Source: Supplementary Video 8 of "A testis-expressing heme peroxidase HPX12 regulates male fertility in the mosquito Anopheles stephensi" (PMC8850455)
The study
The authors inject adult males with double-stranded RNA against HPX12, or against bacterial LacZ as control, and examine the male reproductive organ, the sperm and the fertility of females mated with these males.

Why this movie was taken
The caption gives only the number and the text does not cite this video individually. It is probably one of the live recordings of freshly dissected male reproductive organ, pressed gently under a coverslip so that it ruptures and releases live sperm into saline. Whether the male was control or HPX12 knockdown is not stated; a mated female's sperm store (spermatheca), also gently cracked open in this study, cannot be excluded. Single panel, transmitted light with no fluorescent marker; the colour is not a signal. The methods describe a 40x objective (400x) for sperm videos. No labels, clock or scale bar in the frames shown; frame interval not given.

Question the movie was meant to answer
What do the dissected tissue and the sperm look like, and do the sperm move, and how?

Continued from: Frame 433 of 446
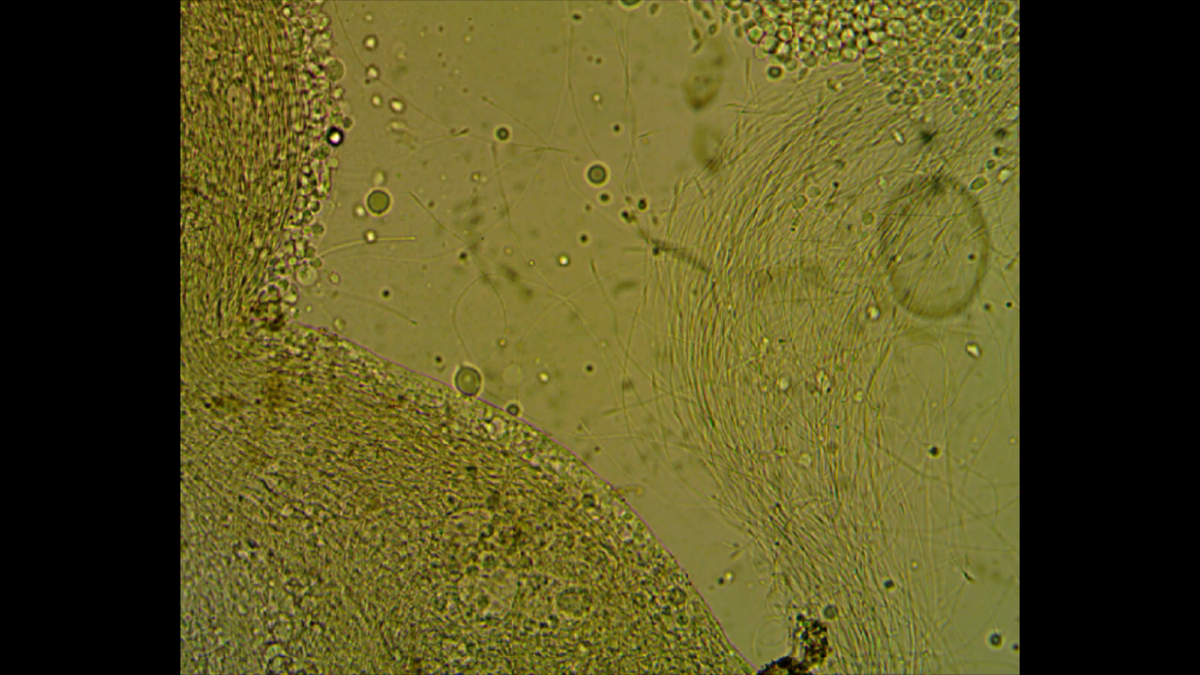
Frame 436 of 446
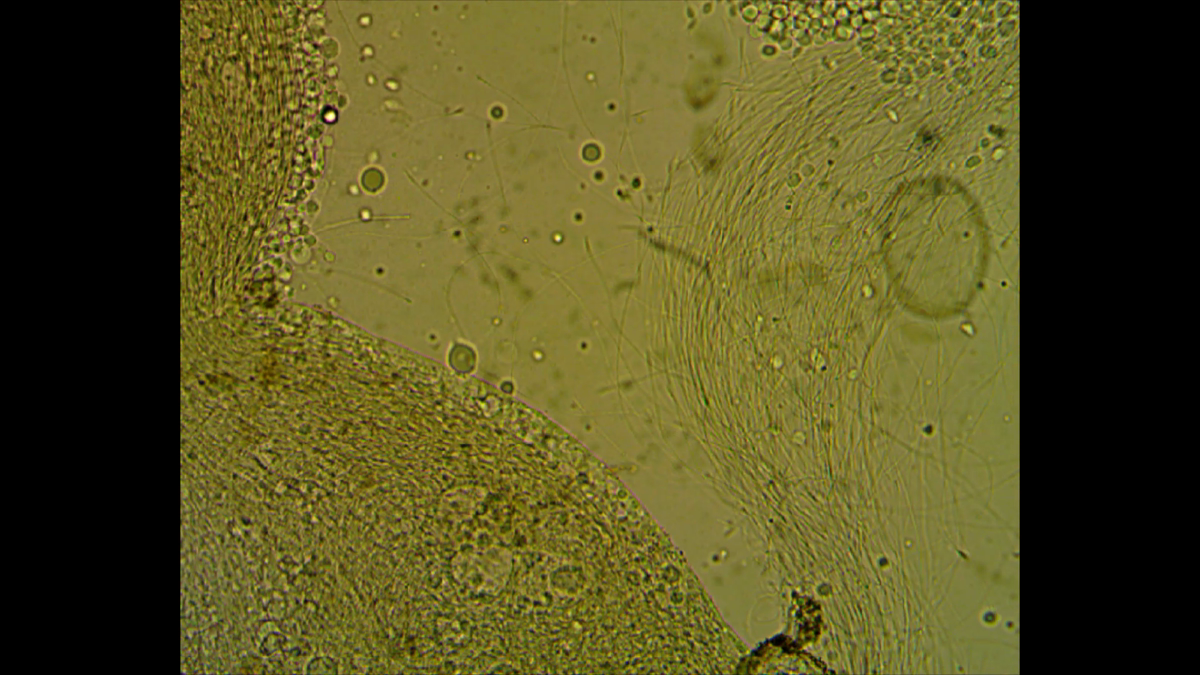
The sperm and sac do not reorganise over this very short interval. The wall, globule fringe, cobblestone cells, saline droplets and free flagella make one shared step, pause, then make a much smaller one, so the slide was moved and no swimming is shown. The striations inside the sac soften during the step and return in the same alignment, which fits motion smear and not flagellar activity.

The threads projecting near the waist keep their curves, and the bright droplet still sits at the same point along the thicker one. Having held its place through a larger step, it is more likely to be stuck there, though a neighbour in the same still fluid would travel likewise. A looping flagellum similarly keeps its curve down to a round droplet against the sac wall, and may be caught on it.

More of the dark-rimmed knob returns to view, with its granular clump still attached. Motility remains unproven, since small or fast bends could be lost in the step.

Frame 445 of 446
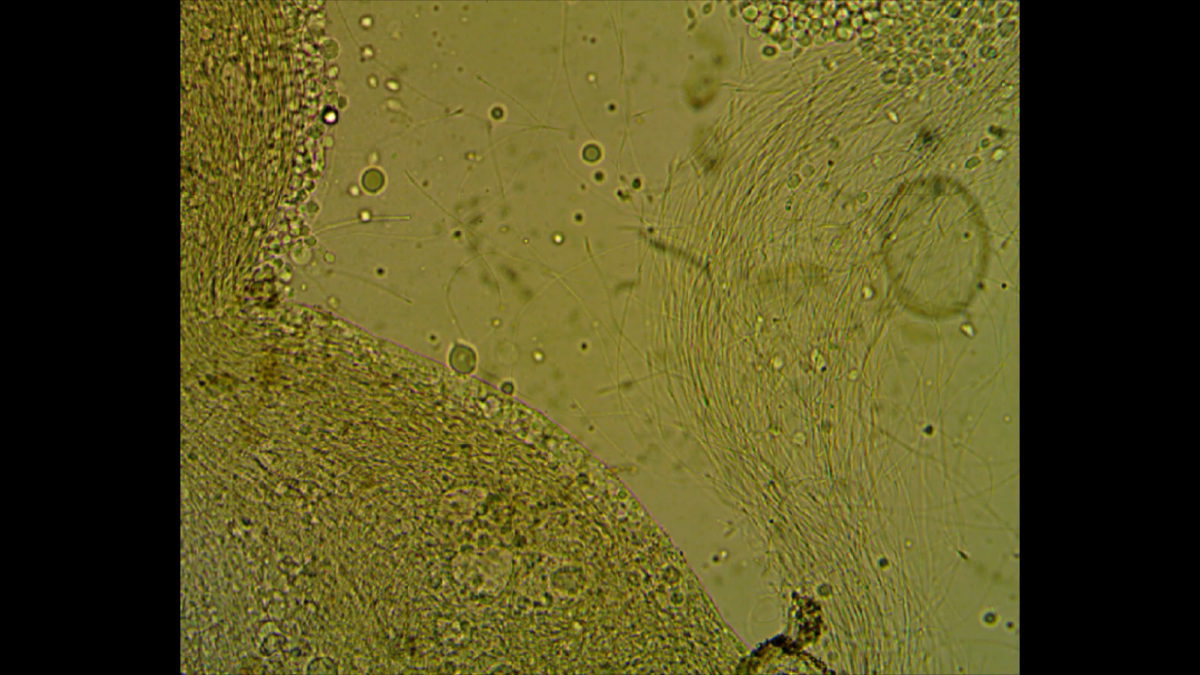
The sperm and the sac stay essentially still to the end, with no swimming, release or rearrangement. The wall, globule fringe, cobblestone cells and saline droplets hold their places to within a barely perceptible shared shift, so slide movement hides little here. The threads projecting near the waist and the flagellum looping down to the droplet on the wall keep their curves, extending the evidence against a large, sustained beat in these cells. A few very faint threads in the saline look clearer or altered, but slight focus change or noise could explain that as well as a small bend.

Inside the sac, the striations flicker in fine detail around vesicles that stay put. Weak bending of packed flagella is possible, but no wave can be followed. The movie therefore shows abundant, long, aligned sperm without demonstrable swimming. Quiescence, tangling or lost viability could each explain this, and with the treatment unknown, none can be tied to HPX12.

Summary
This mosquito's reproductive tract holds sperm as long flagella packed side by side. Dynein drives such flagella in insects generally, but packed storage does not require swimming. At frame 1, sperm form a dense, swirled band, probably bulging from a ruptured testis or seminal vesicle. By frame 82, the band lies beside a pale, globule-fringed lobe and a see-through, pigmented structure, probably sheath. A focus change by about frame 121 shows that free sperm were already abundant, so their appearance was not a fresh release. From frames 243 to 317, the band leads to a smooth-walled sac containing wavy striations and round bodies. This fits an Anopheles testis, whose sperm reservoir looks striated and whose cysts look circular (PMC1570359). Free flagella stream around the outside. By frames 373 to 445, the smooth wall gives way at a waist to a ragged, globule-fringed flank, from which single threads project; the dense stream bypasses it and leads to a cobblestone cell cluster. Nearly all travel was shared by tissue, droplets and sperm, so the slide was moved. The sperm kept their overall arrangement throughout.

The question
The movie answers partly. It shows the organisation of tissue and sperm well: a swirled band (frame 1), pigmented tissue (82, 243), a sperm-filled sac with a flagellar stream outside (317), and single long threads with probable rod-like heads (373–445). Motility is less clear. In the stillest stretches (about frames 121–184, 373–430 and 436–445), no sperm visibly swims, and threads near the waist keep their curves, arguing against a large, sustained beat in those cells. The exceptions are small: one thread end closes a hairpin slowly (142–159), and a few bodies in and beyond the stream creep (405–428). Another recording from this study shows clearly more local movement of small bodies amid still tissue, so vigorous stirring would have been noticed here; the treatment is unknown for both. Flickering striations could be weak bending, noise or focus drift. Many file frames repeat the one before, so fast or small beats could be missed. Quiescence, tangling and lost viability remain possible, and without knowing the treatment, none can be linked to HPX12.

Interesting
First, sperm outside the tract form a near-parallel stream that, pieced together from overlapping views, curves around the whole organ from the pale lobe past the pigmented end and sac tip to the cobblestone cluster (frames 82–445). Seminal material may hold former cyst-mates together, or outflow and coverslip pressure may have combed them. I am fairly sure of the alignment, unsure of its cause and source. Time-lapse from the moment of rupture would separate these.

Second, free sperm show no obvious swimming in saline. They may await activation: in Aedes aegypti, sperm in the male's seminal vesicles are mostly inactive and become rapidly motile once deposited in the female (PMC6898104). They could also be dead; confidence in either is low. Adding accessory-gland extract during high-speed imaging, with live/dead staining, in control and HPX12-knockdown males would test this.

Third, rounded bodies occur as a fringe, a cobblestone cluster and a layer inside the sac wall (frames 82, 373, 445). They could be germ cells, lining cells or secretory vesicles, possibly of different kinds. Confidence is low because no nuclei are resolved. DNA staining with Vasa and membrane markers would identify them, and would help establish whether the sac is testis.

